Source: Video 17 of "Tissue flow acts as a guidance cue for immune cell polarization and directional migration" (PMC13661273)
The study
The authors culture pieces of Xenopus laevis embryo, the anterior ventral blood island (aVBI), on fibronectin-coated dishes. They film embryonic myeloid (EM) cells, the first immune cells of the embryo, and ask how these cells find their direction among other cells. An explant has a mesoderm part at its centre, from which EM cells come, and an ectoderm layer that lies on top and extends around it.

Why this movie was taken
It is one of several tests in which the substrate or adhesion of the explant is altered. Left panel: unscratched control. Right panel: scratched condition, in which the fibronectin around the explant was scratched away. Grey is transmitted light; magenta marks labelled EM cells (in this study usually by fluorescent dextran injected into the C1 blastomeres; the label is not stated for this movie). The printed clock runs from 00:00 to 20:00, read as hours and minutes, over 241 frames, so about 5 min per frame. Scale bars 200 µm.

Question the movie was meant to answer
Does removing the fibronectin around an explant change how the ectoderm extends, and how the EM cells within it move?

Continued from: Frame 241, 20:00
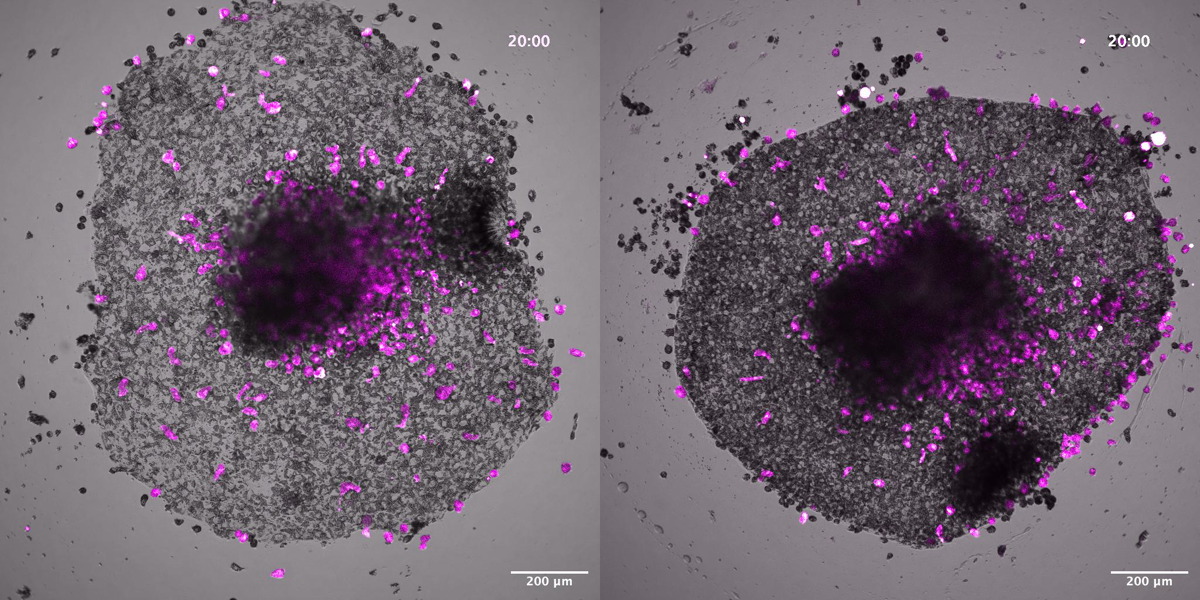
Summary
The yolk-rich mesoderm supplies EM cells, which disperse through the surrounding ectoderm. The ectoderm itself spreads, probably as edge cells grip fibronectin and pull. At 00:00 few EM cells had clearly left either mesoderm. Both ectoderms spread at first, the scratched one at least as fast. Its edge then stopped stretch by stretch: upper and left flanks by about 03:00–04:30, the right flank near 09:30, a folded lower-right notch only near 15:00. The sheet inside kept creeping outward for hours after the rim stopped, packing against it. The control spread steadily until about 12:00, then more slowly, and its left bulge drew back from about 10:30.

Overall, the control grew about 2.6-fold in area (0.55 to 1.4 mm²) and became pale; the scratched sheet grew about 1.5-fold (0.8 to 1.2 mm²) and stayed darker and denser. EM cells emerged in both throughout, in similar numbers and with similar path speeds (about 25 µm/h). Some stretched, rounded up and paused, and several moved 100–170 µm where the nearby edge barely advanced. By 17:00 they had gathered at both rims, and by 20:00 a number lay outside, with unlabelled cells.

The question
For extension the answer is fairly clear: scratching is followed by an early stop, visible at 04:50, 12:00 and 20:00, while the control continues. The initial spreading probably used fibronectin left inside the score marks, which is not visible.

For EM cells, emergence and crawling do not need concurrent extension (12:00, 17:00). What changes is the source of the outward drift. In the control until about 14:30, EM cells moved outward on average no faster than the ectoderm around them (9–13 µm/h), so carriage explains the mean and crawling adds mainly spread. In the scratched explant after 04:50, they drifted outward 3–8 µm/h faster than their slowing sheet, and late total drift was lower (about 6 against 8 µm/h). From 04:50 to 09:30 their paths were somewhat less straight (0.54 against 0.62). A lasting cue from early spreading, crowding, or fibronectin made by the explant itself could supply this bias; another movie of this study, labelled for Xenopus fibronectin (Supplementary Video 18), shows fibrils at the mesoderm border. With one explant per condition and different starting sizes, replicates are needed.

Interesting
EM cells gather along the scratched explant's right and lower-right margin, and some lie outside both rims by 20:00. The edge may be a leaky boundary that slows or turns them, or cells may simply be shed, as unlabelled ones are. Confidence is moderate. Tracking turning and exit with a membrane-labelled ectoderm would test this.

EM cells leave the scratched mesoderm unevenly, many on the right and lower right and few on the lower left (12:00, 17:00), and their drift beyond the sheet's own is largest on the crowded side. Crowding could push cells outward; patchy labelling or local ectodermal structure could explain the pattern instead. Confidence is high for the pattern, low for the cause. Staining all EM cells and varying their density would separate these.

The control ectoderm becomes pale and mottled while the scratched sheet stays dense. Extension may thin the sheet and open space, changing the terrain EM cells cross, yet their crawling speed hardly differs. Confidence is moderate for the difference, low for its effect. Confocal thickness and gap measurements, paired with EM speed relative to the moving sheet, would test it.

